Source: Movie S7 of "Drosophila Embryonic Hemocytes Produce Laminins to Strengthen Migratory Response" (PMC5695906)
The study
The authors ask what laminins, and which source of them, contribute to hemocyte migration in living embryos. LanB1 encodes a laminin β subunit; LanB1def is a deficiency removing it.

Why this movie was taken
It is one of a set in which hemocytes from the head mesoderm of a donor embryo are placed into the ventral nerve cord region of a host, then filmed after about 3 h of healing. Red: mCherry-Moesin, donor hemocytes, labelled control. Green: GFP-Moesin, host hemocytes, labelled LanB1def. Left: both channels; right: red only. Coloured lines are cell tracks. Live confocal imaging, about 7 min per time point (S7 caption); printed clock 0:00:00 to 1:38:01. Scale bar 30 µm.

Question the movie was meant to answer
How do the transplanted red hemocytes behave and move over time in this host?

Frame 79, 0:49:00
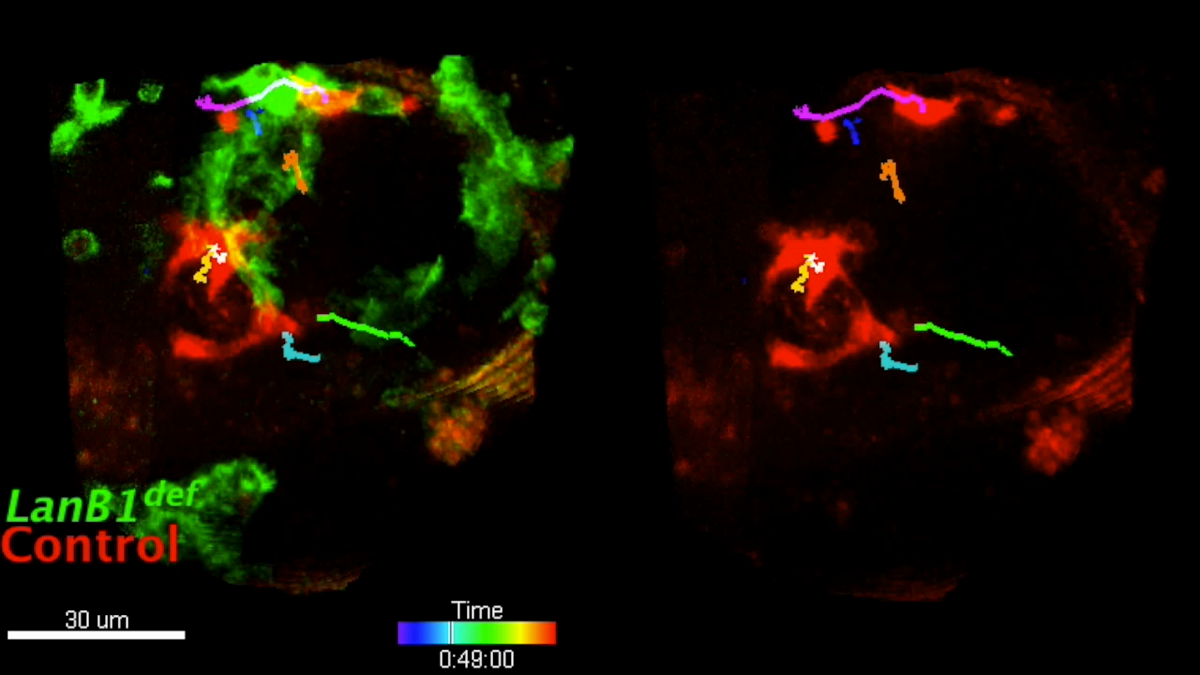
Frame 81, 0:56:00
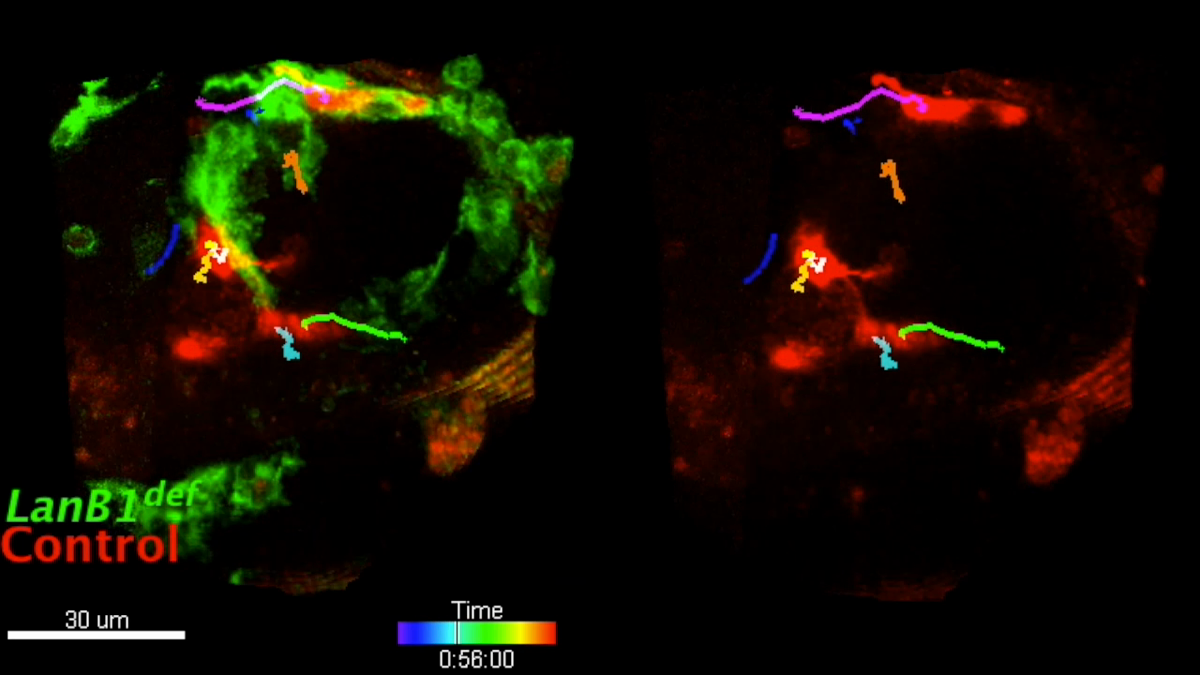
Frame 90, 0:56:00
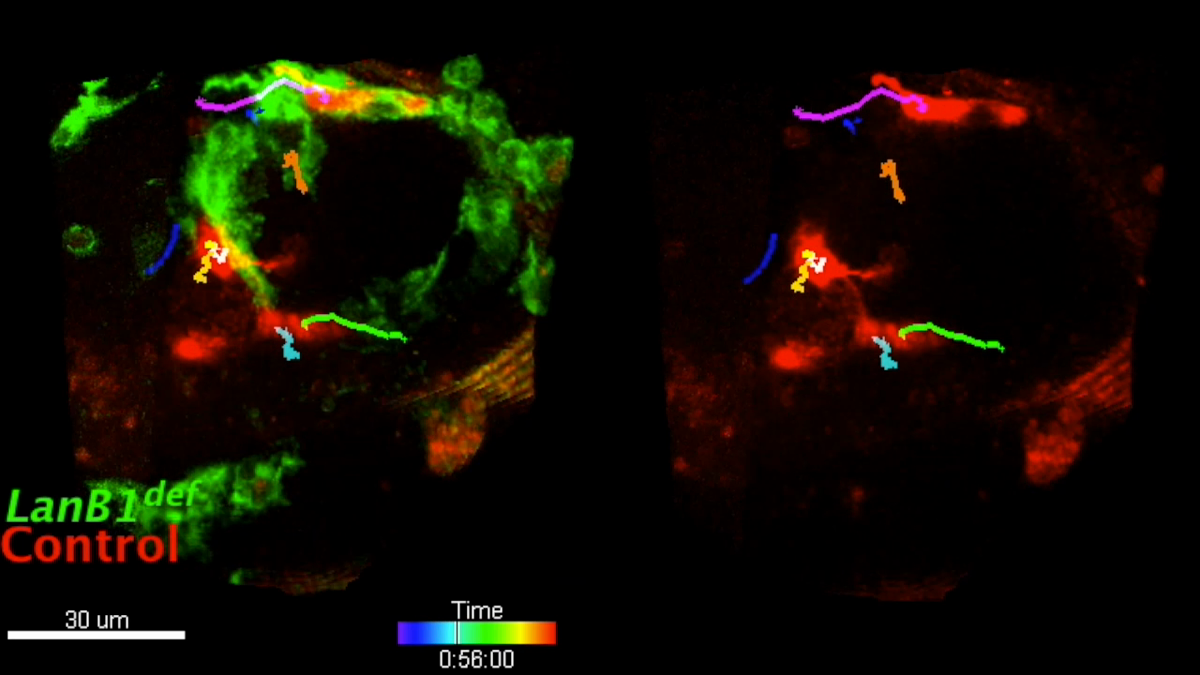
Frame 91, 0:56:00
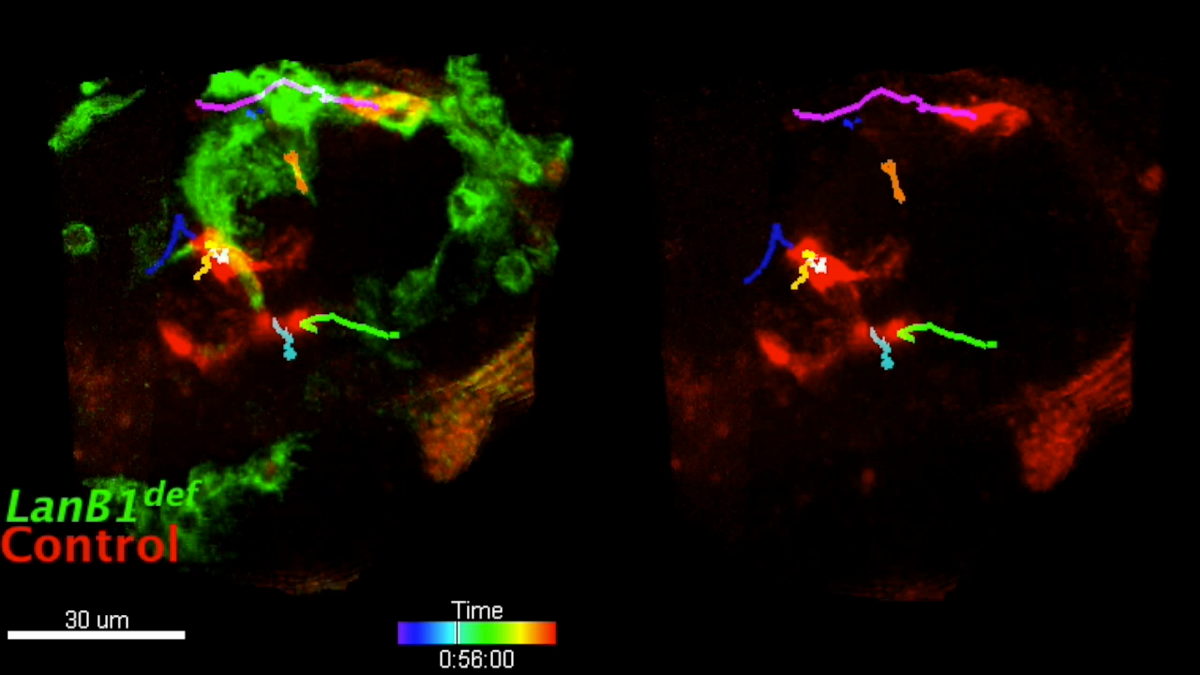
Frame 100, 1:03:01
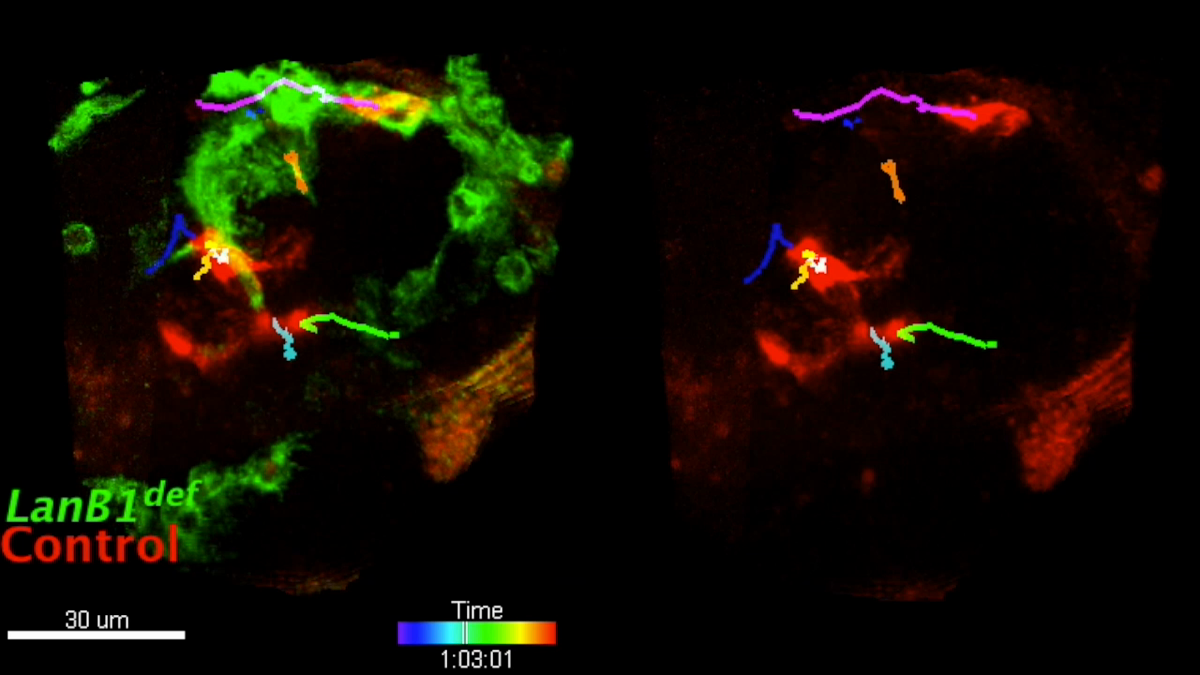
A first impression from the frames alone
A donor hemocyte appears to pass its contents across a host hemocyte band: probe first, lamella next, body last, remnant left behind. Seen: at 0:49 most of the bright mCherry-Moesin lies on the ring side of the host band. At 0:56 a thin process about 10 µm long crosses to the other side. It fans out at 1:03 and becomes a broad curved lamella at 1:10. By 1:17 most of the signal lies on the far side, with a small bright piece left at the crossing point. Inference: the cell crosses over, under or through a line of host hemocytes, with the bulk following an established front, as in a small-scale transmigration. The notes treated this as leaving the band and did not single out the change of side. Alternative: two donor cells overlap, and one brightens on the far side while the other fades.

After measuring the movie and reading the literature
A transplanted fly blood cell crosses a neighbour's arm
In one event in one film, a transplanted fly blood cell appears to send a thin process across the arm of a host blood cell and then move most of its bulk to the other side within about 20 minutes; the flattened film cannot show whether it passes over, under or through.

Three tests that would settle this cannot be run on the movie: a z-reslice, a nuclear marker and faster sampling. What follows is one event, in one of three transplant movies, on one of about nine drawn tracks.

Hemocytes of the fly embryo usually retreat after touching (PMC4398973). Here a transplanted control hemocyte beside the tapering arm of host LanB1-deficient hemocytes appears to pass it.

The change of side is seen. The file has 15 images, seven minutes apart, five of which cover the event. At 0:49 most of the donor clump is on the ring side, with a short protrusion already across. At 0:56 a neck about 0.7 um wide, with a faint fan at its tip, reaches 6 um past the arm. It broadens, and by 1:17 the bulk is across. The far-side share goes 0.13, 0.22, 0.61, 0.96, or 0.23, 0.22, 0.49, 0.86 with a fixed line, while total red from 0:56 stays within about 20%. The crossing point and far body are joined well above background at 0:56, 1:03 and 1:10.

Some measurements weaken this. Without a hand cut for a neighbouring donor cell, the share reaches only 0.55 at 1:24; and values of 0.34 to 0.36 occur at 0:28 and 0:35, when donor and host overlap. The clump also loses about 40% of its red between 0:49 and 0:56. One cell moving remains more likely (about 75%) than two touching cells exchanging brightness. The authors' tracking agrees, with a single white track along the path, plotted in Fig. 2C'.

Three parts of the first reading need trimming. The 'remnant', about one sixth of the red, sits where the authors' yellow track ends, carries a spot of its own to the end and sends out a spike at 1:24; I infer a second donor cell. The 'band' is the thin end of a host arm whose signal halves between 1:03 and 1:10, so it may be yielding. 'Transmigration' is untested: passing over or under a thin process would look the same in projection.

No clear repeat was found in two other transplant movies, and nothing here tests a role for laminin.

Protrusion first and body afterwards is known for fly hemocytes leaving pupal veins (PMC6122984) and entering the germband (PMC8735623). What remains new is only that the obstacle is another hemocyte. The source paper plots the path, but the passages, Fig. 2, mmc1.pdf and the mmc16.pdf passages do not describe the crossing. A modest new case of known behaviour.

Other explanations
1. Two overlapping or touching donor cells, one fading on the ring side while another brightens on the far side (about 20%). For: two tracked objects in the clump from 0:42; joined signal does not prove one cell. Against: a thin neck with intermediate shapes, near-constant total from 0:56, no separate far-side body at 0:49.

2. True transmigration through or between host cells (about 10%). For: a narrow neck at the arm. Against: a neck is also seen when cells simply extend a process; only one thin arm is present; depth unknown.

3. The host arm thins, withdraws or swings aside (about 15% as main cause, likely a contributor). For: its ridge signal goes 174, 156, 72, 66, 63 from 0:56 to 1:24, halving as the bulk passes, and its line shifts by 2 to 3 um. Against: with a fixed line the share still goes from 0.23 to 0.92, and the cell extends 15 um beyond.

4. Splice, bleaching or saturation artefact (under 3%). Repeated frames are accounted for, 2 to 6% of body pixels are above 245, and whole-field red is 187 to 219 from 0:49 to 1:31.

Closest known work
Nearest: PMC6122984 (opened in part). Drosophila pupal hemocytes probe a vein wall with protrusions, then the cell body moves across. Same: fly hemocyte, protrusion first, body after. Differs: an epithelial wall, a wound cue, many events.

PMC8735623 (opened in part): embryonic macrophages insert an actin protrusion between germband tissues, then body and nucleus. Same order and cell type; the barrier is tissue.

PMC4398973 (opened in part): colliding hemocytes overlap lamellae and repel. A contrast: here the donor passes.

PMC5695906 (source): plots the track.

Left as new: only that the obstacle is an arm of another hemocyte, in one event. Searches for this returned no matching title; the search covers titles and abstracts only.

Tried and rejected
The first panel-alignment script failed partway and was redone. A fixed line with a wide window mixed in ring cells: its far-side area was already 55 um2 at 0:35 and 60 um2 at 0:49, falling to 49 at 1:03 before rising to 98 at 1:31. The automatic ridge jumped to the wrong structure before 0:42 and was weak from 1:10; its unfavourable values are reported. Looking for a far-side donor body before the crossing found only a short protrusion at 0:49. No clear repeat in mmc6 or mmc7. The connectivity test is weak from 1:17 because filled track pixels lie on the path. The search on microtubule-based repulsion returned mostly unrelated papers.

